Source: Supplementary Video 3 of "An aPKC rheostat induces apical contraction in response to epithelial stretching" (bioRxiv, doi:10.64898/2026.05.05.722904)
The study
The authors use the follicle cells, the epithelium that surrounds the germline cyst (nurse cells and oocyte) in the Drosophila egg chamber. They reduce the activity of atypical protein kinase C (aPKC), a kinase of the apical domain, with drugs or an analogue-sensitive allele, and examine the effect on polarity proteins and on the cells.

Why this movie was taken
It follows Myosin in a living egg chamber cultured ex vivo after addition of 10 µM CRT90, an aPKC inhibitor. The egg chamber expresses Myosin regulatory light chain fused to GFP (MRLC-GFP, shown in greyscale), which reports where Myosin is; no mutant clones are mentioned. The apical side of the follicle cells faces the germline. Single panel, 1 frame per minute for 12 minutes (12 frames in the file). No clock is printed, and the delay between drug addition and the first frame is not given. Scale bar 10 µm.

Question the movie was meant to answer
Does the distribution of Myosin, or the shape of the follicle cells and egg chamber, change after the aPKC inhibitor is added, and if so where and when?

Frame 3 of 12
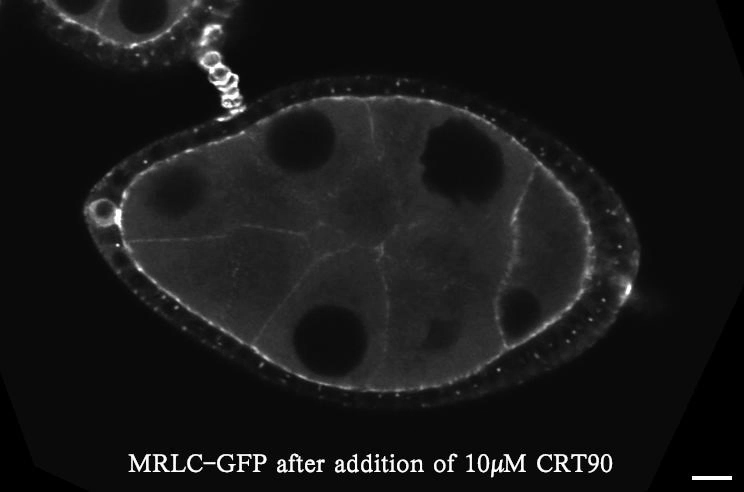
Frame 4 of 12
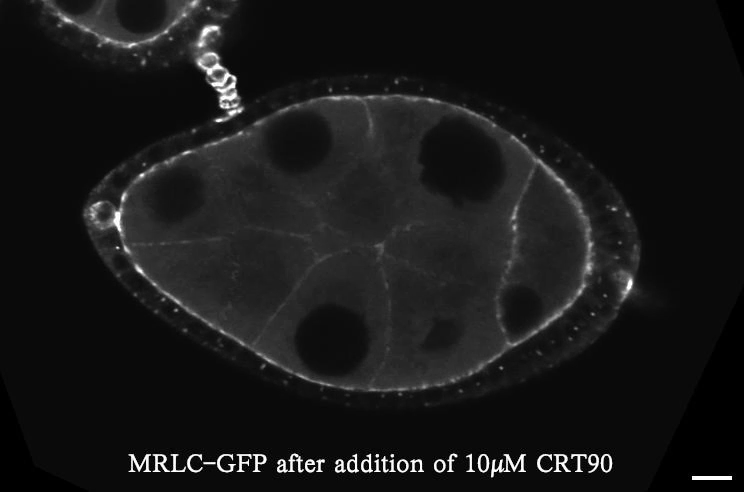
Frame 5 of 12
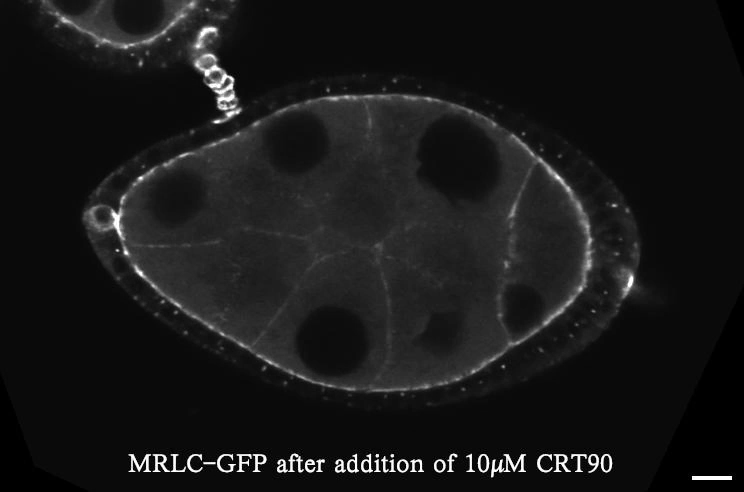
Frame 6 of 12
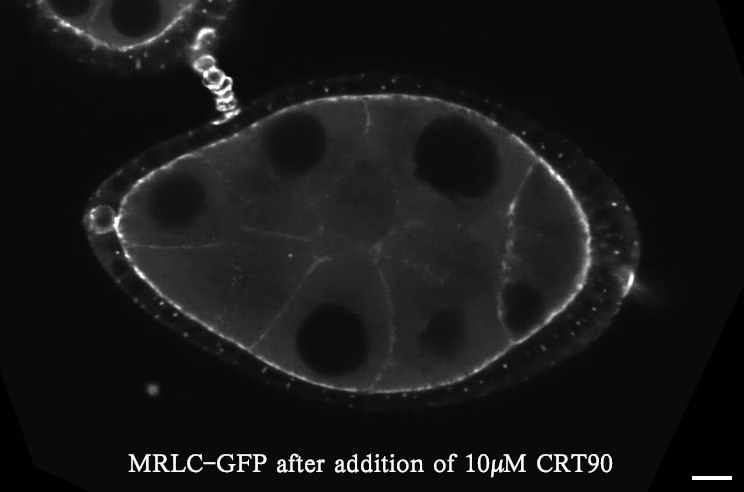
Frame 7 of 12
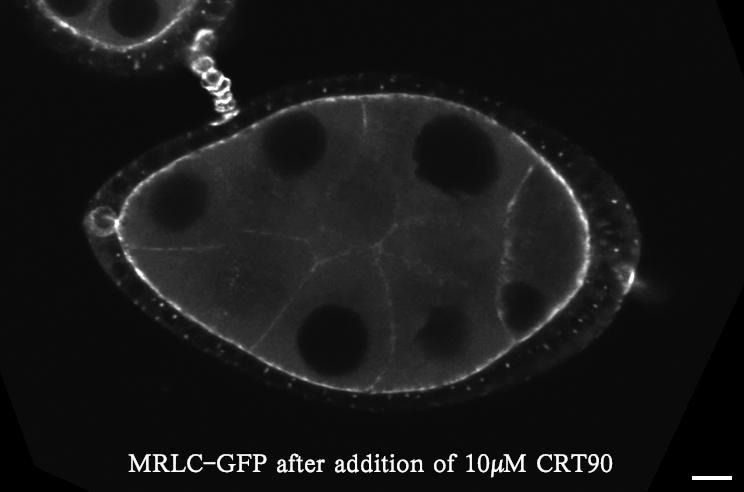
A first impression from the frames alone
The apical Myosin gain largely matches the follicle cells that contact the oocyte. Seen: the granular line behind the oocyte becomes a thick continuous band, about 60% above its start according to the notes. The line over the middle nurse cells rises only about 15% and then eases. In the last frames the strong band ends close to where the oocyte-nurse cell border meets the layer. Known: aPKC keeps Yurt off the apical domain and so limits apical constriction; posterior follicle cells are specified differently from main-body cells and contact a different germline cell. Inference: the same inhibitor exposes a regional difference in recruitable Myosin or in an activator such as Rho kinase or Yurt. The difference could depend on posterior fate, on oocyte contact or on local curvature. A uniform loss of a general apical brake would not predict so regional an edge.

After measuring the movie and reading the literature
Myosin builds up mainly around the oocyte
In one filmed fly egg chamber treated with an aPKC inhibitor, the Myosin line where the follicle layer touches the oocyte roughly doubles while the line over the middle nurse cells barely changes, but the movie cannot tell whether the extra Myosin is in the follicle cells or in the oocyte's own cortex, and it has no untreated control.

The deciding tests are missing: there is no single-compartment Myosin reporter, z-stack or vehicle control. So the rise is seen; its cell of origin and cause are not.

Follicle-cell apices press against the germline, so a bright line at the contact can be follicle apical cortex, germline cortex, or both. In the one Myosin movie, unrolling the line shows integrated Myosin at the oocyte contact going from 411 to 865 from frame 4 on, while the line over the middle nurse cells rises at most 15% and returns. The contact shortens by only 12%, so packing does not explain it. Sixty-two per cent of the gain lies on the 20% of the contour facing the oocyte. The match is imperfect: it holds at 1 of 2 corners. At the lower side the doubling begins more than 10 um inside the corner and the neighbouring nurse-cell flank also gains; the best alignment is displaced by 4-6 um, and smaller gains occur near the anterior pole. A second chamber, in stills, shows the brightest band along the oocyte by eye, bounded sharply at one corner and already enriched at 0 min.

The first reader assigned the gain to follicle cells. The data do not show that. In Video 5 (one chamber), wild-type cells reach similar Rok over nurse cells and oocyte, so the proposed pathway is not itself oocyte-restricted. Within one yurt-null clone, a Rok line is strong where cells face the oocyte (103-130) and near background over nurse cells (49-61), stopping at what appears to be the oocyte border. Either the oocyte cortex carries it, or follicle cells touching the oocyte have a Yurt-independent route. It was already high in the first frame and gained only a quarter, so it speaks to location more than response.

The same group reported this Sqh-GFP stock enriched at the oocyte posterior cortex, with active MRLC on oocyte cortex touching follicle cells. What is left as new is the acute rise under inhibitor.

Against the oocyte reading: the oocyte-nurse cell border, unambiguous oocyte cortex, dims (50 to 22), partly by leaving the plane, and published work found Rok dispensable for posterior MRLC phosphorylation.

I favour an oocyte-cortex contribution at about 45%, a regional follicle response at 32%. A focus change is a serious rival: a nucleus enters the plane at frame 4, when the rise begins.

The paper displays the pattern but says only 'apical enrichment'. A limited search found no report of acute Myosin loading at the oocyte contact after aPKC inhibition. Germline-only knock-down of the tagged protein would decide.

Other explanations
(1) Follicle cells touching the oocyte, or of posterior fate, recruit more apical Myosin (about 32%). For: the paper shows apical Rok and constriction in follicle cells, and the lower flank beyond the oocyte also gains, as a posterior-fate domain could. Against: wild-type cells in S5 reach similar Rok over nurse cells and oocyte (151-153 versus 139-155, f3-4); the Rok boundary inside one yurt-null clone would need a Yurt-independent follicle route.
(2) Focus drift, tilt or rotation (about 12%). For: a nurse-cell nucleus appears from frame 4, the same frame as the rise; the upper oocyte border detaches from the layer in frames 7-12; the oocyte-nurse cell line dims. Against: cytoplasm is near steady (39 to 44-46), the middle nurse-cell line is flat, and uprighting should sharpen the peak rather than double the integrated signal (inference). Not excluded without z-stacks.
(3) Spontaneous change unrelated to the drug (about 8%). No vehicle Myosin movie seen. Against: sustained over frames 4-12, and a similar state in Fig. 4C'.
(4) Curvature or a JAK-STAT polar gradient alone (about 3%). Correlation with curvature 0.25; minor anterior-pole gains leave room for a contribution.

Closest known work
Nearest, opened: PMC8791603 (Doerflinger 2022, same group). Same: Sqh-GFP and Zip-GFP enriched at the oocyte posterior cortex; MRLC-2P on oocyte cortex touching follicle cells; same fly stock listed. Differs: steady state without aPKC inhibitor. Left as new: only the acute rise at the oocyte contact after the inhibitor, in one movie. Opened in part: PMC5805408 (Alegot 2018), JAK-STAT gradient of apical contractility from both poles; regional follicle contractility, but no drug and not tied to the oocyte. Abstract openings only: PMC8282337, aPKC dislodges Yurt and releases apical tension; PMC4197659, Par-6/aPKC anterior/lateral in the oocyte.

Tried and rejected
Curvature as predictor (r = 0.25). Arc compression (12%, too small). Saturation or display scaling (background 10-11 throughout, few saturated pixels). Transfer of Myosin from the oocyte-nurse cell border to the posterior: the border falls 50 to 22 but also leaves the plane, so transfer is not claimed; the fall is listed as evidence against general oocyte-cortex loading. Automated Yurt line in S6: the tracker jumped to the outer edge, numbers discarded. Cysts clones in Fig. 5D: oocyte position not identifiable, not used. Posterior cells of S4: not clone cells, so only a weak negative.

